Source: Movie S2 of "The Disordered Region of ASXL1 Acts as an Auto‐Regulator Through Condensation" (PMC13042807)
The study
The authors express tagged full-length and shortened forms of human ASXL1 in cultured cells and compare where the proteins go, how they are arranged in the nucleus and how they behave over time.

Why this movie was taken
It is a FRAP (fluorescence recovery after photobleaching) test of ASXL1-TR, a truncated form modelled on a common patient mutation (R646fsX12), in live human 293T cells. Green is ASXL1-TR fused to mEGFP; there is no other marker. It is a single confocal view (Zeiss LSM800). Following the paper's FRAP figure, the two small dotted circles should be the bleached region (the one inside the cell outline) and a background region (the one outside), and the large dotted outline the area used for total fluorescence. A 488 nm laser pulse at 80% power was applied after the fifth frame. The stated series is 85 cycles at 0.8 s intervals; the file has 88 frames, so the exact frame-to-time match is unsure. No clock or scale bar is seen in the frames supplied.

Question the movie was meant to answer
After bleaching, does the green signal in the bleached region change over time, and if so, how fast and how far?

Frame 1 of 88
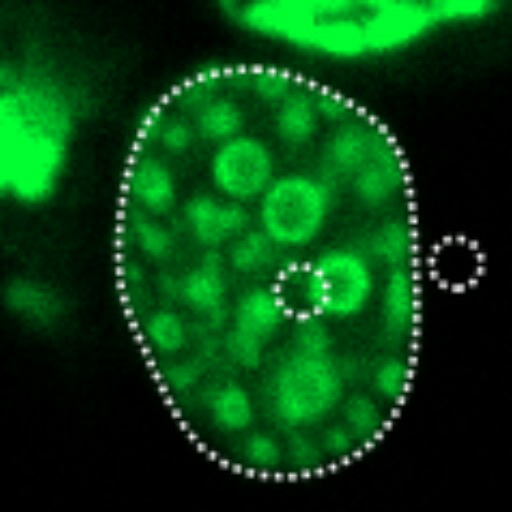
ASXL1 normally works on chromatin, where its DEUBAD domain activates the deubiquitinase BAP1, which removes ubiquitin from histone H2A. The R646fsX12 truncation keeps that N-terminal part but loses much of the long disordered region and the C-terminal PHD finger. Here ASXL1-TR-mEGFP fills what is probably the nucleus of one 293T cell, although no DNA marker confirms this. The neighbouring cells are far brighter, as expected if expression varies from cell to cell.

The protein is unevenly distributed: it concentrates in many rounded or irregular bodies, with a weaker pool between them. At least three large bodies carry more ASXL1-TR in a rim than in the core. They could be hollow assemblies or shells around something that excludes the protein; this image cannot distinguish them, nor show whether the bodies are liquid.

FRAP asks whether ASXL1-TR molecules exchange. The pulse destroys mEGFP fluorescence locally without removing the protein, so any return reports intact molecules arriving from elsewhere. Rapid, full return would mean a mobile pool; little return would mean molecules held in place.

This is the pre-bleach state, with no bleached gap evident. The marked spot covers mostly the weak pool and only one edge of a rimmed body, so movement of that body could alter the reading without any exchange.

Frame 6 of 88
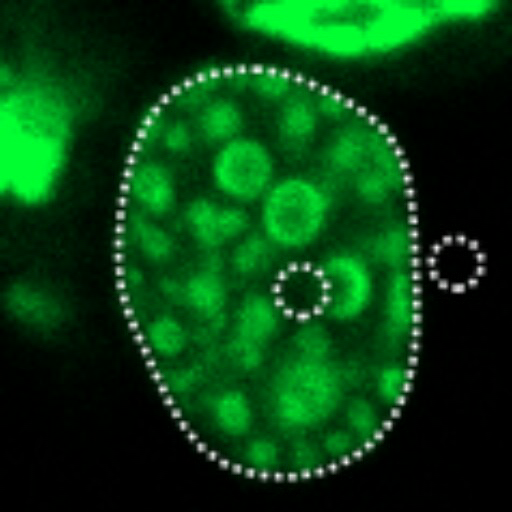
The laser pulse has destroyed mEGFP fluorescence in one part of the nucleus, setting up the exchange test. Through frame 5 the rimmed body beside the spot kept its whole outline. In frame 6 its side within the spot is dark and a crescent of ASXL1-TR remains on the far side, roughly where it was, so this is bleaching rather than the body moving away. The weak pool in the spot has dimmed too, while distant bodies look much the same.

The bleached ASXL1-TR is presumably still there, only invisible. The sharp asymmetry means intact molecules from the far rim had not evened out around the body by this first post-bleach image. That argues against mixing faster than about one frame, but slower exchange remains possible. The body's core and the near side of a neighbouring body also look dimmer, probably from stray laser light, though bleached molecules moving out during the pulse could contribute.

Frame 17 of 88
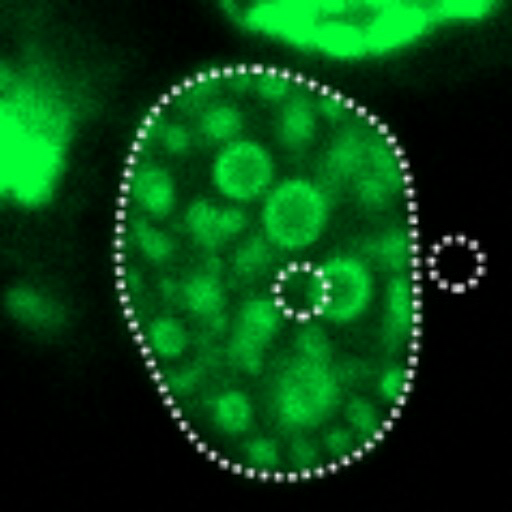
ASXL1-TR molecules are exchanging, and by two routes. The bleached edge of the rimmed body begins to brighten in the first frame after the pulse and climbs from about a third of its earlier level to about three quarters by frame 17, roughly 9 s later. The far edge barely moves, so the body has not slid into the spot.

One route is inside the body. Over frames 6 to 10 the surviving crescent loses about a tenth of its signal while the bleached edge gains, and the body's total hardly changes. The more distant rimmed body does not dim, so intact and bleached molecules are probably swapping sides. In other systems such preferential internal mixing marks liquid-like condensates rather than proteins binding clustered sites (PMC9758202), but this pulse hit less than half of the body, so it is a hint and not a test.

The other route is from outside. From about frame 12 the body's total rises too, so intact ASXL1-TR also enters from the surrounding pool or from above and below the plane. The rim re-forms in its old place, so whatever favours ASXL1-TR there persists while molecules turn over.

The weak pool in the spot recovers at a similar pace, from about half to over 80%. Free GFP would be expected to even out over so small a spot almost at once, so this pool is probably slowed by binding.

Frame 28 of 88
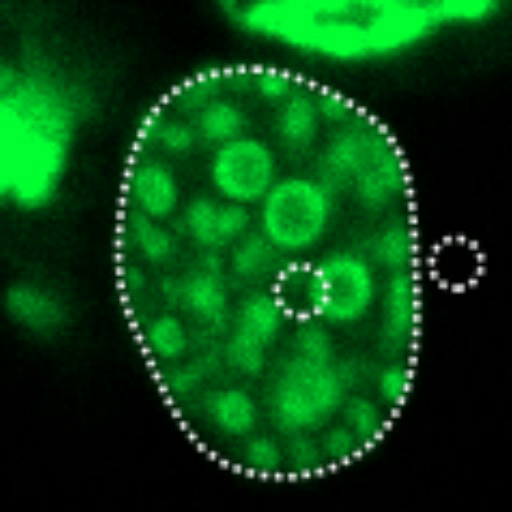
ASXL1-TR exchange is slowing but still under way: over these 11 frames (about 9 s) the bleached edge of the body climbs from about three quarters to about 84% of its earlier level, measured against the rest of the nucleus. The ring now looks nearly continuous around a dimmer core. Slowing is expected as the difference between bleached and intact molecules shrinks, though a more slowly exchanging fraction could add to it.

The body's total also rises a little while its far side holds level, so the gain is not only a loan from the surviving crescent; intact ASXL1-TR is still entering from the surrounding pool or from out of plane. The body now matches the two unbleached rimmed bodies in brightness, but it began roughly 17% brighter than they were, so this match does not mean full recovery. The weak pool in the spot has regained about 90% of its earlier, naturally low level.

The large bodies keep their places and rims without fusing, so their architecture is stable on this timescale even though molecules in the bleached body turn over.

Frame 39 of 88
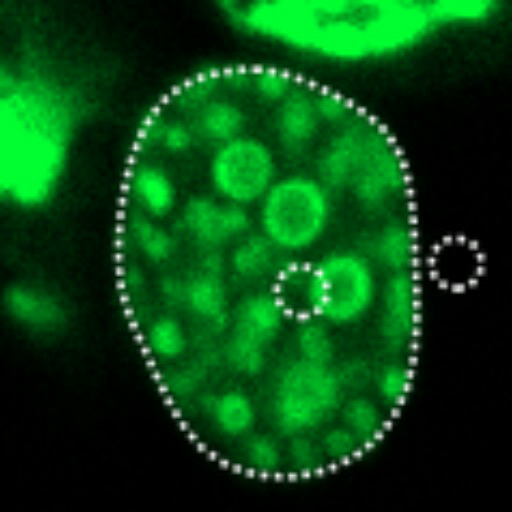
ASXL1-TR has evened out inside the bleached body, but the body as a whole is still refilling. Over these 11 frames (about 9 s) its bleached edge rises from about 84 to 92% of its earlier level relative to the rest of the nucleus. The far side still looks slightly brighter, but the ratio between the two sides is back to what it was before the pulse. Mixing within the body is therefore finished as far as this test can show, since exchange between evenly bleached regions is invisible. The body's total keeps climbing, from about 87 to 91%, so the continuing gain needs intact ASXL1-TR from the surrounding pool or from out of plane. Entry across the body's boundary appears slower than mixing inside it.

The clearest change elsewhere is in a small body at the nuclear edge, far from the spot. From about frame 30 it brightens on one side, and by frame 39 it is compact and among the brightest bodies. Its distance from the spot makes a delayed bleaching effect unlikely. It probably turned or drifted through the focal plane, though local gain of ASXL1-TR is possible. Meanwhile the large rimmed bodies stay separate and round.

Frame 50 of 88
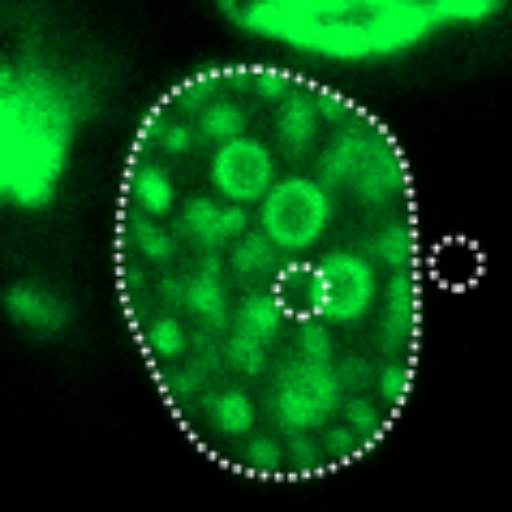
ASXL1-TR recovery in the bleached spot is now nearly complete: over these 11 frames (about 9 s) the body's edge there reaches about 95% of its earlier level relative to the rest of the nucleus, and the weak pool beside it is back to about its starting level. The body's total hardly rises beyond the flicker between frames, so the slow refilling of the body is levelling off about 35 s after the pulse. A small immobile fraction could remain hidden.

The other two large rimmed bodies lie close together, yet they neither merge nor change shape, and a dimmer strip still separates them. They may simply not be in contact, or a stabilising surface or anchoring to chromatin could keep them apart. The one nearer the spot shows a somewhat stronger rim against its core than early in the recording; a slight change in focal plane could do this, so it does not prove that ASXL1-TR moved to the rim.

The small body at the nuclear edge remains bright, so its earlier gain was not a momentary flicker, but its cause is still unclear.

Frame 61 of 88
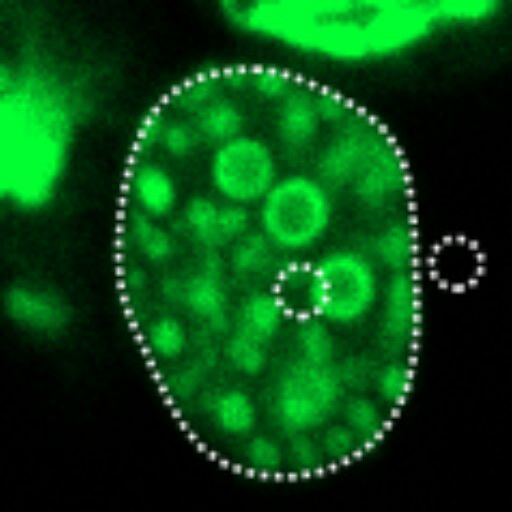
ASXL1-TR in the bleached body has reached its plateau: over these 11 frames (about 9 s) the re-formed rim remains closed and neither the bleached edge nor the body's total makes a lasting gain.

The unbleached rimmed bodies do not fade under imaging; they are now roughly 8 to 9% brighter than before the pulse, as is much of the nucleus, and the neighbouring cells have brightened too. A change shared by unconnected cells is unlikely to be protein moving into these bodies; slow focal drift or illumination is more likely. Any further rise in the raw spot signal therefore has to be judged against the rest of the nucleus before it is read as recovery.

The rim of the unbleached body farther from the spot looks weaker in a few single frames near the end, but this is within its usual frame-to-frame variation. Its neighbour keeps a clear rim around a dimmer core. The weaker cores still contain signal, so these bodies are not simply empty of the protein in their middle. The adjacent bodies again stay round and separate.

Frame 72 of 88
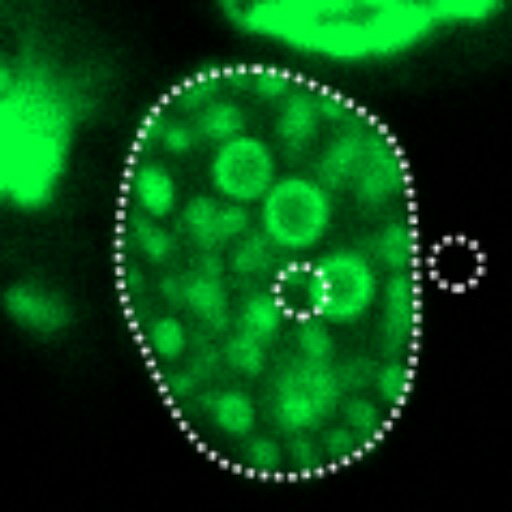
ASXL1-TR in the bleached body remains near its plateau: over these 11 frames (about 9 s) the rim stays closed around a dimmer core. The bleached edge drifts up by a few percent relative to the rest of the nucleus, but this only recovers a similar dip just before and lies close to the level reached about 35 s after the pulse. More than 50 s after the pulse, no large slow component is apparent, although a small immobile fraction could still be hidden.

The three large bodies keep their round shape, rims and separation. The smaller assemblies also show no lasting rearrangement: two lobes beside the spot stay joined through a slightly dimmer neck whose depth varies from frame to frame without a trend. Nothing here shows division or fusion, so over this interval the arrangement of bodies is steady while the molecules in them remain exchangeable.

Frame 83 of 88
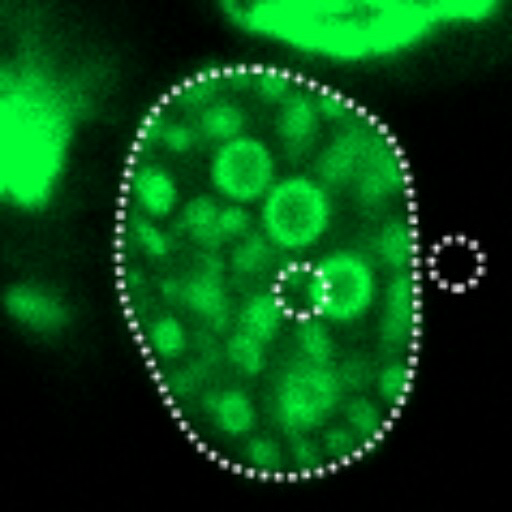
ASXL1-TR in the bleached body shows little further net change: over these 11 frames (about 9 s) its rim stays closed around a dimmer core, and any gain in its total is no more than about 2%. By roughly 60 s after the pulse at the stated interval, the bleached edge stands at about 97% of its earlier level relative to the rest of the nucleus. Most of the ASXL1-TR there therefore appears exchangeable, although a small immobile fraction cannot be excluded from one cell.

The smaller assemblies keep their arrangement. The two lobes beside the spot stay linked by a dimmer neck, which is at least as clear by frame 83 as at frame 72. Another pair of lobes nearby keeps a notch between its parts throughout; its depth flickers, but the lobes do not become one. Noise and small movements through the focal plane explain such changes better than fusion or fission.

The three large rimmed bodies remain round and separate, so their organisation persists while many of the molecules in the bleached one have been replaced or remixed.

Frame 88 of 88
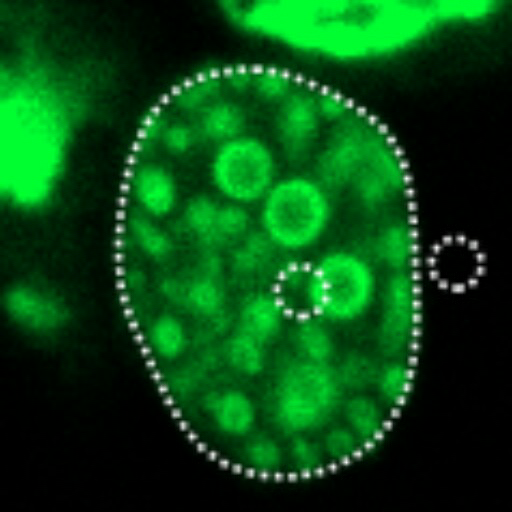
ASXL1-TR ends the recording in its exchanged, plateau state: over these last five frames (about 4 s) the bleached body keeps a closed rim around a dimmer core, with no further net change. The two lobes beside the spot stay linked by a dimmer neck, with no sign of division.

For the question asked, signal in the spot fell to about 45% of its earlier level, regained half of the loss in about 6 to 7 s, and levelled off by about 35 s at roughly 96 to 98%, judged against unbleached parts of the same nucleus. Most ASXL1-TR there is therefore probably mobile. The body as a whole ends at about 94%, so it may have retained some bleached copies. The body stayed in place, so its movement did not create this recovery, but the spot combines a body edge with the weak pool, and a single curve blends the two.

The early dimming of the surviving crescent, with slower refilling of the whole body, fits a liquid-like condensate. Ordinary recovery curves alone cannot tell this from binding to clustered sites (PMC9758202). The lack of fusion between neighbouring large bodies says little, because they are not clearly in contact and about 70 s is short.

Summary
ASXL1-TR-mEGFP gathers in bodies within what is probably the nucleus, with a weaker pool between them. Three large bodies carry more protein at the rim than in the core. Around frame 6 the laser pulse destroyed fluorescence on one side of a rimmed body and in the weak pool beside it, leaving a crescent of intact protein on the body's far side. Recovery then had two overlapping parts. Over frames 6 to 10 (the first 3 to 4 s) the bleached edge gained while the crescent lost about a tenth of its signal and the body's total stayed level, as expected if molecules mix within the body. From about frame 12 the total rose too, so intact ASXL1-TR also entered from outside or from out of plane. The two sides regained their original ratio by about frames 31 to 39 (20 to 26 s), while the body as a whole refilled until about frame 50 (35 s). Little changed after that up to frame 88 (about 66 s). The large bodies stayed round and separate, so their organisation outlasted the position or residence of many of their molecules.

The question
Yes, signal returns. Measured against unbleached parts of the same nucleus, the spot falls to about 45% of its earlier level, regains half of the loss in about 6 to 7 s, stands near 79% by frame 17, 86% by frame 28 and 92% by frame 39, and levels off by about frame 50 at roughly 96 to 98%. That would make more than 90% of the ASXL1-TR in the spot mobile. The bleached body as a whole ends at about 94%. It began about 17% brighter than its rimmed neighbours, so reaching their level was not full recovery. These values come from one cell and from displayed brightness. The nucleus and neighbouring cells also brighten slowly, probably through focal drift or illumination, so the uncorrected spot ends above its starting level. The spot mixes a body edge with weak pool, and frame timing is uncertain. Several cells are needed; recovery alone does not prove a liquid.

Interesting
1. The surviving crescent dims while the bleached edge brightens, before the whole body refills. In other work such preferential internal mixing separates liquid-like condensates from proteins binding clustered sites (PMC9758202). I am fairly confident of the dimming, because a more distant rimmed body does not show it, but less so of its meaning, because less than half of the body was bleached. Calibrated half-bleaching of many bodies would test it.

2. ASXL1-TR favours the rim, and the rim re-forms after bleaching. The core may hold something that partly excludes it, or the bodies may be layered. The pattern is clear, its cause unknown. Z-stacks with markers for DNA, RNA, nucleoli and BAP1 would help.

3. Two large rimmed bodies lie close together for about 70 s without fusing, with a dimmer strip between them throughout. They may not touch, or a stabilising surface or chromatin anchoring could hold them apart. The authors describe fusion and fission of these bodies in a recording with 49 s between images (Movie S1), so this one is too short to count against a liquid. Longer three-dimensional imaging would tell.

4. A small body at the nuclear edge, far from the spot, brightens from about frame 30 and stays bright, easing slightly towards the end. Movement through the focal plane is more likely than local gain of protein, but my confidence is low. Fast z-stacks in unbleached cells, with a second label marking position, could separate them.

